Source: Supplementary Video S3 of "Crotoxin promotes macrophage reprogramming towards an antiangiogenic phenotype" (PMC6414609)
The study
The authors treat rat peritoneal macrophages with crotoxin (CTX), a rattlesnake venom toxin, or leave them untreated. They collect the medium the macrophages then condition for 24 h, and test what it does to cultured endothelial cells (proliferation, adhesion, migration, tube formation).

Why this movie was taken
It is the control of a pair on single-cell migration. Mouse thymic endothelial cells (line t.End.1) were plated sparsely on type I collagen and given supernatant from untreated macrophages; the companion movie uses supernatant from CTX-treated macrophages. Single panel, greyscale; it looks like transmitted light, and no fluorescent marker is mentioned for this assay, so cell shape and outline are what can be seen. The methods give a 10x air objective and one image every 5 min for at least 24 h. The clip is a small crop (220 by 458 pixels) with no printed clock or scale bar; the period it covers and its real frame interval are not stated. About 28 of its 56 frames are distinct.

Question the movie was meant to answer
How do the shape, edge protrusions and position of endothelial cells change over time in supernatant from untreated macrophages?

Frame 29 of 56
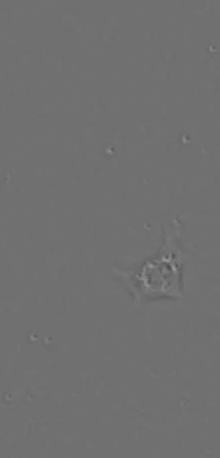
A single endothelial cell sits on type I collagen with no neighbour in view, so cell-cell junctions are not restraining it and any movement must come from its own cytoskeleton. The t.End.1 line comes from a thymic hemangioma transformed by polyoma middle T and behaves like angiogenic rather than resting endothelium (PMC8371242). In migrating endothelial cells generally, Rac-driven actin polymerisation pushes out thin lamellipodia, integrins anchor them, and Rho-driven actomyosin contraction pulls the body forward and peels the rear away. On collagen the main grip is probably α2β1: in umbilical vein endothelial cells, losing α2 impairs spreading and migration but losing α1 does not (PMC9751114). Macrophages can tune this cycle by secreting growth factors, cytokines and matrix-modifying enzymes. Here the cell receives supernatant from untreated macrophages, giving the baseline for judging the crotoxin supernatant.

At this moment the cell is adherent, well spread and multipolar. It extends a tapering process on one side and a pointed one roughly at right angles to it, while the margin opposite the first process bows inward between two sharp corners. That shape suggests contractile actin bundles strung between adhesion sites, though neither is labelled. Refractile granules, probably vesicles and other organelles, crowd around a clearer central area that is likely the nucleus. No broad leading lamella stands out, although a very thin one could escape this low contrast, so one frame cannot tell which process, if any, will lead.

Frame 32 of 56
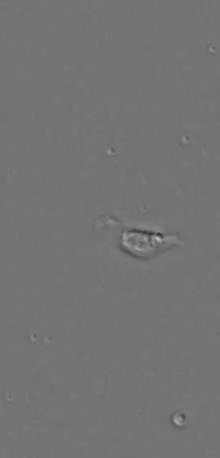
The endothelial cell lets go of its multipolar anchorage and starts to move, probably because actomyosin contraction overcame several of its integrin adhesions. It first holds nearly the same shape, then draws in its corners and becomes a spindle. By the current frame its body is compact and has shifted by roughly 0.7 of a body width, almost clear of the ground the body had occupied, while most debris on the collagen stays put. The sharper, higher-contrast margins suggest a thicker, less spread body, although a focus change could add to this.

One speck just ahead of the cell does move. It sits still until the cell contracts, then jumps about 0.4 of a body width in the same direction as the body, although the visible margin does not reach it. An extremely thin lamella or a fine tether probably carried it, so the cell may hold more ground in front than can be seen; chance dislodging is less likely but possible.

A small fan now lies on another side, joined to the body by at most a faint bridge. It occupies collagen the cell had not visibly covered, so it is more likely a new actin-driven lamellipodium than a leftover tail. The tapered process on the opposite side is probably still-attached rear. Neither earlier process clearly became the front, so the cell seems to have repolarised. Rounding before division could also compact it, but the persistent processes make that less likely.

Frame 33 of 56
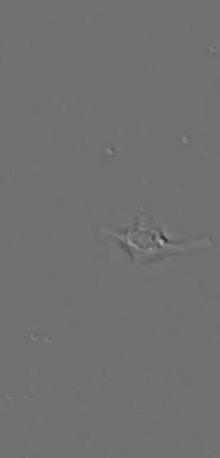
The endothelial cell spreads again after its contraction, and the body hardly moves while it does so. The compact spindle flattens into a four-cornered cell with concave margins between its corners. Its outline loses contrast, as expected if it thinned, though a focus change could contribute. The persistent refractile spot at the base of the longest process suggests that part stayed thick. Renewed Rac-driven actin assembly and new integrin contacts with collagen probably outpaced actomyosin pull, which still bows the edges inward.

The process I called the rear was probably not a passive tail: its tip advances about half a body length or more and ends in a small knob, whereas a trailing tail would lengthen only if the body pulled away. On the opposite side, a narrow process continuous with the body now reaches roughly where the fan lay, supporting the idea that the fan belonged to this cell. With protrusions competing on several sides, the cell has no stable front. Re-spreading without splitting further weakens the division explanation.

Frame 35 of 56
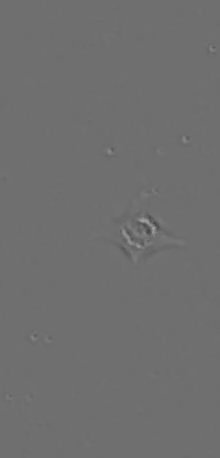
The endothelial cell gives up its longest process and probably starts to build a broader front on another side. The process loses its knobbed end and shortens by nearly half within one frame, then holds its new length. Its tip adhesions probably failed to mature, letting actomyosin pull it back, so the earlier advance was a short-lived probe. The opposite narrow process thins to a barely visible strand.

Beyond the former short peak, a very faint sheet with small irregular features near its edge now seems to reach onto new collagen. One of those features is probably the speck that had jumped ahead of the cell earlier: it now moves again, by about half a body width, away from the tip of the peak, while fixed debris holds still. Its repeated displacement supports a real, thin, ruffling lamellipodium whose contrast is close to background.

The central body rounds up with a bright rim, suggesting a thick region around the nucleus, and shifts slightly toward that sheet. The pointed corner facing away first probes outward by roughly a third of a body width and then draws back to its old length between concave, probably contractile margins. The cell may be gaining polarity, but this wavering corner and the small displacement leave that provisional.

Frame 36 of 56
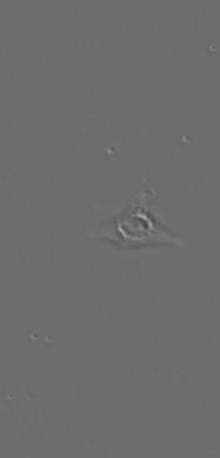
The endothelial cell releases its rear, supporting the provisional polarity I suggested. The pointed corner facing away from the faint sheet is gone. Its margin has drawn in by roughly half the width of the rounded central body and now runs as a smooth, nearly straight edge between the two side processes. The corner's adhesions probably gave way under Rho-driven actomyosin tension, leaving contractile bundles spanning the two remaining anchorages.

The central body, probably including the nucleus, shifts slightly toward the sheet while debris on the collagen stays put. The sheet's irregular features remain about where they were, so the body is catching up with a held front rather than following a fresh advance. The longer side process keeps its tip nearly in place, and the opposite strand now looks like a broader, thin flap, so its thinning was temporary. These side attachments probably still limit how far the body can move.

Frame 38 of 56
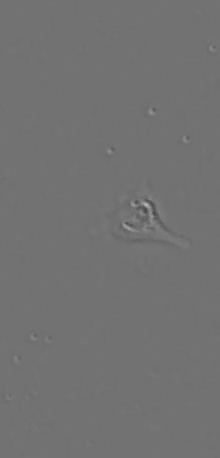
The endothelial cell gives up one of the two side attachments that were holding its body, and its shape becomes more one-sided. The flap first sharpens into a process with a bright knob at its tip, then withdraws by more than half the width of the central body, probably because its adhesions failed under actomyosin tension. The knob could be retracting cytoplasm, although a drifting particle is possible.

In its place the cell shows a broad, very faint rounded margin, perhaps a thin lamella running round toward the earlier sheet. The bright rim around the centre breaks into separate arcs, as if the thick perinuclear region were flattening. The body and smooth rear edge creep a little further toward the sheet, whose irregular features fade without clearly advancing.

The opposite process remains anchored and its tip edges outward, so it is not simply a passive tail. Polarity may be turning away from it, but displacement is still small.

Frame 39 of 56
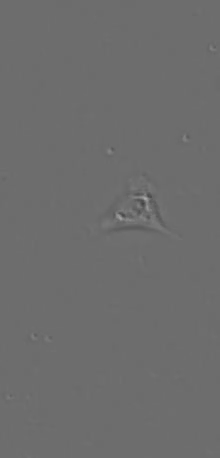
The endothelial cell now moves as a unit toward the faint sheet, the clearest sign so far that its polarity has settled. Its body, including a dark internal spot that is probably nuclear, advances by about a fifth of the body width. The sheet's edge moves forward by a similar amount, while neighbouring debris on the collagen holds still. The sheet now looks like a textured lamella, separated from the thick perinuclear region by a bright transverse ridge, so actin assembly there is probably adding new ground as the body follows.

The rear margin moves furthest at its middle and bows into a smooth arc, as expected if contractile actomyosin is pulling it between two adhesive corners. One is new: the broad faint margin has sharpened into a corner, so that side regained an anchorage after losing its flap. At the other, the long process narrows and its tip pulls back, ending its outward probing. It now behaves more like a trailing tail, though one interval cannot show that this will last.

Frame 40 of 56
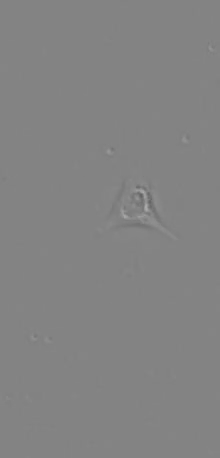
The endothelial cell carries its body forward faster than its front and rear edges move, so this interval looks more like contraction and nuclear advance than new protrusion. The thick central region and the probably nuclear dark spot move toward the sheet by about a quarter of the body width, while the rear margin follows by only about a third as much and debris stays put. The sheet's forward edge gains no clear ground and its textured features fade, so the gap ahead of the nucleus shrinks by roughly half. Ruffling may have paused, though an extremely thin lamellipodium could be missed.

The bright rim becomes more continuous around a narrower, longer perinuclear region, weakening my earlier suggestion that it was flattening. The side margins now run smoothly into the front, consistent with tension along the direction of travel. The long process sharpens and its tip draws in slightly as the body leaves it behind, supporting its role as a trailing, still-attached tail; the opposite corner stays faintly anchored.

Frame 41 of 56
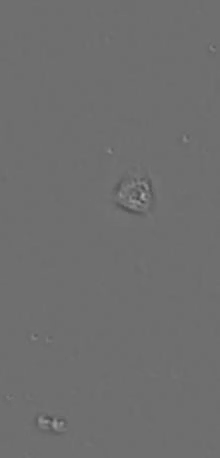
The endothelial cell lets go of its rear and pulls its cytoplasm into a compact body, completing the release that was lagging behind. Both the long tail and the opposite faint corner have withdrawn, and the concave edge between them has become a short, nearly straight margin about a third of a body width further forward. Their adhesions probably failed under actomyosin tension, although a hair-thin strand where the tail lay may be a retraction fibre still stuck to collagen.

The nuclear region barely advances, so this was mainly rear retraction. Ahead of it, faint fine spikes and streaks reach slightly onto new ground, consistent with a thin, actin-rich front persisting. The granular interior probably reflects retracted cytoplasm thickening around the nucleus, though the overall brightness shift makes texture less reliable. The remaining front and corners argue against mitotic rounding.

Far behind it, two touching rounded bodies appear abruptly, probably loose cells or debris that drifted in; they are too distant to be this cell's daughters.

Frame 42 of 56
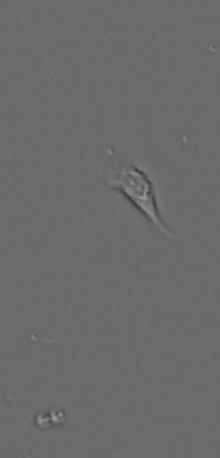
The endothelial cell goes from compact to a strongly polarised teardrop, with a broad thin front on one end and a single long tail on the other. The tail reaches about one body width beyond the previous rear corner, along the line of the faint strand. My earlier reading of a completed rear release was therefore too strong: either that strand was a still-attached tether that cytoplasm refilled, or the cell sent out a new rear process. The frames cannot separate these, especially with the true interval unknown.

The nuclear region advances by about a quarter of the body width, and its bright outline reappears as the granular interior smooths, consistent with respreading. A faint fan reaches onto new collagen almost to a stationary debris speck, oblique to the earlier front, so Rac-driven actin assembly has probably shifted and steered the cell. Nearly straight flanks converge on the tail, suggesting actomyosin tension along the new axis.

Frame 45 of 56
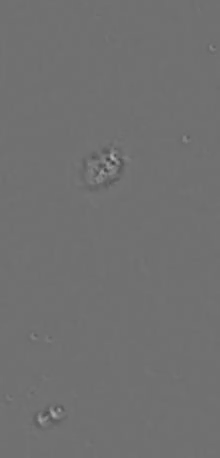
The endothelial cell moves onto the ground its fan had claimed and then loses the polarised shape that carried it there. The body first broadens behind the front while the tail thins and its tip draws in. The tail then disappears within one frame, probably because its last adhesions failed under actomyosin tension, leaving a three-cornered cell. By now the body has advanced by nearly one body width, covering or sweeping up the debris speck that lay ahead while other debris holds still. This supports the fan as the true front and the process behind as a trailing tail.

A small refractile body appears briefly beyond one corner and vanishes; it could be a short-lived process tip or a drifting particle.

The cell is now a compact, granular oval with no clear front or tail, probably from cytoplasm gathering around the nucleus. The faint margin could hide a thin lamella. Early rounding for division or stress is possible, but neither is shown.

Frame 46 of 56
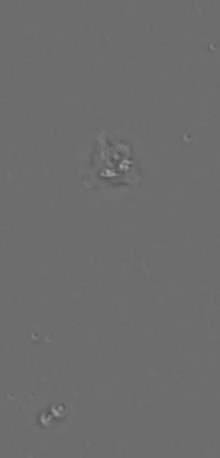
The endothelial cell flattens back onto the collagen, so the compact oval was another brief contraction in its spread-contract cycle; re-spreading as one cell without a cleavage furrow weakens division as the explanation. The granular oval opens into a four-sided cell, with one tapered process reaching about half a body width onto new ground and two faint, thin corners splayed on the opposite side. The margin between those corners bows inward, as expected if contractile actomyosin is again strung between fresh integrin adhesions, while Rac-driven actin assembly probably extends the corners themselves.

The refractile granules, previously spread through the body, now sit in two clumps near that margin and one flank. Thick perinuclear cytoplasm and organelles probably remain there while the rest thins, although swept-up debris could contribute. The cell's centre shifts only slightly while nearby debris stays nearly in place, so this interval is mainly spreading. With protrusions on several sides, the cell has not yet rebuilt a clear front or tail.

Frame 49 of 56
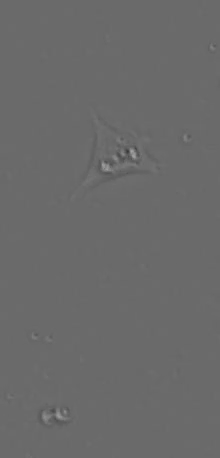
The endothelial cell stretches into a thin, three-pointed star, spreading in opposing directions rather than choosing one. A very faint sheet first reaches out beyond one rear corner but is gone a frame later, so that probe probably failed to form lasting adhesions. The corner then settles closer to the body, while the opposite one lengthens into a process with a briefly bright tip. The tapered process extends last, and the cell's span has grown by roughly half.

The margins between the three tips become smooth and concave, as expected if actomyosin bundles pull between integrin anchorages on the collagen. The body shifts only about a quarter of its width, away from the bowed margin, probably because the pulls largely balance. The granules gather into a band near that margin, leaving the rest thin and clear; they are probably thick perinuclear organelles, though swept-up debris remains possible. Continued spreading further weakens division as the reason for the earlier compaction.

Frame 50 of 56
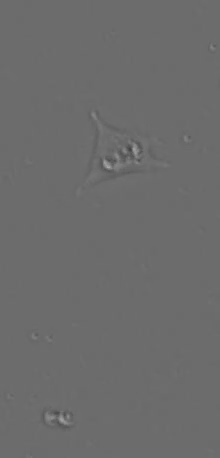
The endothelial cell begins to break the balance of its three-pointed stretch: two processes draw in slightly while the third lengthens. The tapered process shortens and its tip thickens into a bright knob, which would fit cytoplasm bunching as actomyosin pulls on weakening adhesions. The long process at one end of the bowed margin also pulls in a little. At the other end, the short corner narrows into a finer process and reaches about a fifth of the body width further, probably by new actin assembly.

The granule-rich centre shifts slightly toward that extending side while nearby debris stays still, suggesting that the net pull is tilting that way. The bowed margin barely moves and remains anchored at both ends. Faint streaks beside the lengthening process could be a thin lamellipodium, but they are near background. No broad front or rear release has appeared, so renewed polarity is only a possibility.

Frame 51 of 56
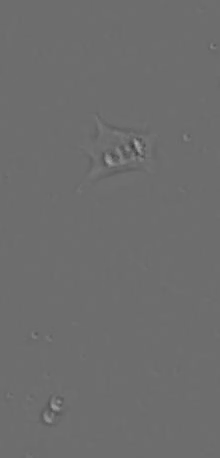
The endothelial cell gives up the fine process that had seemed to be winning and starts probing elsewhere, so the tilt I saw in its tension has not become a lasting direction. That process draws in by about a third of the body width, probably because its young adhesions failed under actomyosin pull. A blunt, faint margin with two weak corners remains on that side, perhaps a thin lamella. On the opposite flank, the smooth concave edge between the tapered and long processes now carries a small new point, likely local actin assembly anchored by fresh integrin contacts.

The tapered process loses its knob but stays out, so that bunching did not lead to full release. The granule-rich centre and the bowed margin shift only slightly, making this mostly edge remodelling without a clear front.

The distant rounded pair pivots while still touching, supporting my suggestion that these bodies are loosely attached.

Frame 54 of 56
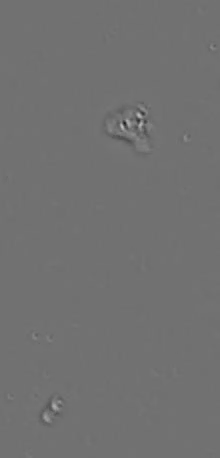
The endothelial cell breaks out of its stalled, multi-anchored stretch by contracting and moving its body away from the bowed margin. The tapered process disappears first, while a process near the new flank point reaches out; probably that point grew, though the old process could have swung across. It holds its tip as the long process shortens to a stub. Meanwhile a faint, uneven margin with a brief bright fold appears opposite the bowed edge, probably a ruffling lamellipodium offering new adhesion, and a thin process briefly reaches out on the far flank.

All these processes then withdraw within one frame, probably as actomyosin tension broke their adhesions. The granule-rich centre advances in growing steps, totalling over half the compact body's width, onto the ruffled side while debris stays put. The bowed margin and its short corner are carried along too, by about 0.4 of a body width. In the final contraction a blunt projection stays close to where that corner had just come to rest, so it may be a late rear attachment. Its presence argues against mitotic rounding, but no broad front is clear yet.

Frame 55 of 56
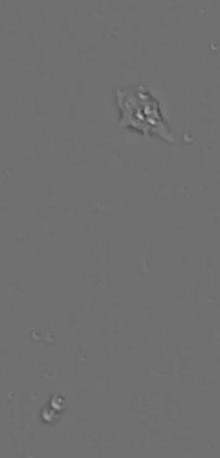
The endothelial cell moves and re-spreads in the same step, so this contraction feeds into travel instead of stalling in place. The granule-rich centre advances by about a third of the compact body's width, continuing away from the former bowed margin, and the margin ahead gains similar ground while nearby debris stays put. The compact body opens into a thin, four-sided shape, with a fine corner on one flank and a tapered process on the other, both over new collagen. The tapered process now points almost at a long-fixed debris speck. Rac-driven actin assembly probably extends these while actomyosin draws in the rear; the concave flank behind the fine corner fits tension between fresh adhesions.

The blunt projection no longer holds its site, so any rear attachment there was brief: it either released or swung into the tapered process. A small notch in the rear margin may mark where it withdrew. Flattening without splitting again argues against division, but the splayed corners still give no single stable front.

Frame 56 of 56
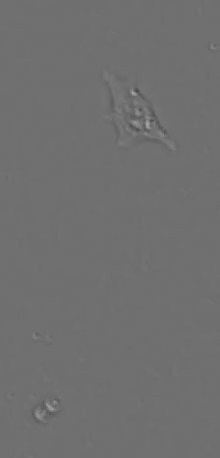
The endothelial cell switches from travelling back to spreading, and its forward run stalls as it stretches along an axis oblique to its recent path. The fine flank corner lengthens by roughly half a body width onto new collagen. The corner beside the rear margin reaches backward by a slightly smaller amount, while the tapered process extends only slightly, so the tip-to-tip span grows by about a third. Actin assembly probably builds these points. The notched rear margin becomes a smooth inward arc, as expected if contractile actomyosin tightens between new adhesions.

The granules dim and spread apart, consistent with thinning, and their centre stops advancing, slipping back by only about a tenth of a body width. The margin I saw gaining ground ahead has therefore not become a lasting front. The long-fixed speck just beyond the tapered process disappears as that tip draws nearer, so the cell may have pulled it in or knocked it loose; the frame does not show which.

The clip ends with the cell single and multipolar. Under untreated macrophage supernatant, this cell remains motile, but its polarity is short-lived and often reset. One cell cannot establish the control population's behaviour.

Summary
A lone endothelial cell crawls by repeatedly spreading, contracting and letting go. In migrating cells generally, Rac-driven actin assembly pushes out thin edges, integrins grip the collagen, and Rho-driven actomyosin pulls the body forward and frees the rear. None of these is labelled here. Times are frame numbers because the clip's real interval is unknown.

The notes begin with the cell multipolar (29); it compacts and shifts (32), then re-spreads (33). It releases a rear corner (36) and moves with its faint front sheet (39). By 42 it is a polarised teardrop, whose body advances nearly one width by 45 before the cell compacts, its tail having withdrawn at 44. It flattens (46), stretches into a three-pointed star (49–51), contracts and travels again (54–55), and ends re-spreading as its advance stalls (56).

Comparing distant frames adds to my last note: polarity often reset and the path veered, yet the cell ended about four perinuclear widths away while most fixed debris stayed put. The file's earlier frames are not repeats: from 2 to 29 the same cell had already moved about three widths, on a different course until it turned near 20.

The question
The movie answers this partly. In supernatant from untreated macrophages, this cell alternates between spread, multipolar shapes (29, 33, 49–51, 56), compact ones (32, 41, 45, 54) and one clear teardrop (42). It extends tapered processes and corners on several sides, and many withdraw within a frame or two (35, 38, 51, 54). Projections in several directions are also described in untreated t.End.1 cells on collagen (PMC8371242). Faint sheets, probably lamellipodia, also appear, and the fan at 42 is the best-supported front. Displacement is clear across 29, 36, 42, 50 and 56. In the companion movie, one cell in supernatant from crotoxin-treated macrophages stays a two-ended spindle, roughly triples its length through thin processes and ends close to where it began. That contrast rests on one cell each. Speed cannot be calculated without scale and interval, thin lamellae may be missed, and many cells are needed to claim a crotoxin effect.

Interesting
1. The cell makes steady net progress while its shape resets (29–56). Its net displacement is about 0.8 of a coarsely sampled path, although its heading swings by about 100° around 45. It may retain some front–rear memory, for example in its Golgi–centrosome axis, or follow an external cue. The turn near 20 and the swing at 45 make a fixed course unlikely, and chance remains possible. Track many cells for directional persistence, label the centrosome, and compare uniform supernatant with fresh medium.

2. The cell disturbs debris in its path. One speck jumps ahead of it twice (31, 34) while other debris stays still, and specks beside its edge vanish by 44 and at 56. Coarse refractile clumps appear later (46–50). A thin unseen lamella may push, pull or engulf particles, but they could be hidden or dislodged, and the clumps could be organelles. My confidence is moderate for contact and low for uptake. Add pH-sensitive fluorescent beads and image confocally with labelled membrane.

3. Two touching rounded bodies appear at 41, pivot, and remain unspread to 56. They could be a loosely attached endothelial doublet, dying cells or carried-over macrophages. Their persistence is clear; their identity is not. Stain for CD31, a macrophage marker and viability, and repeat with filtered supernatant.

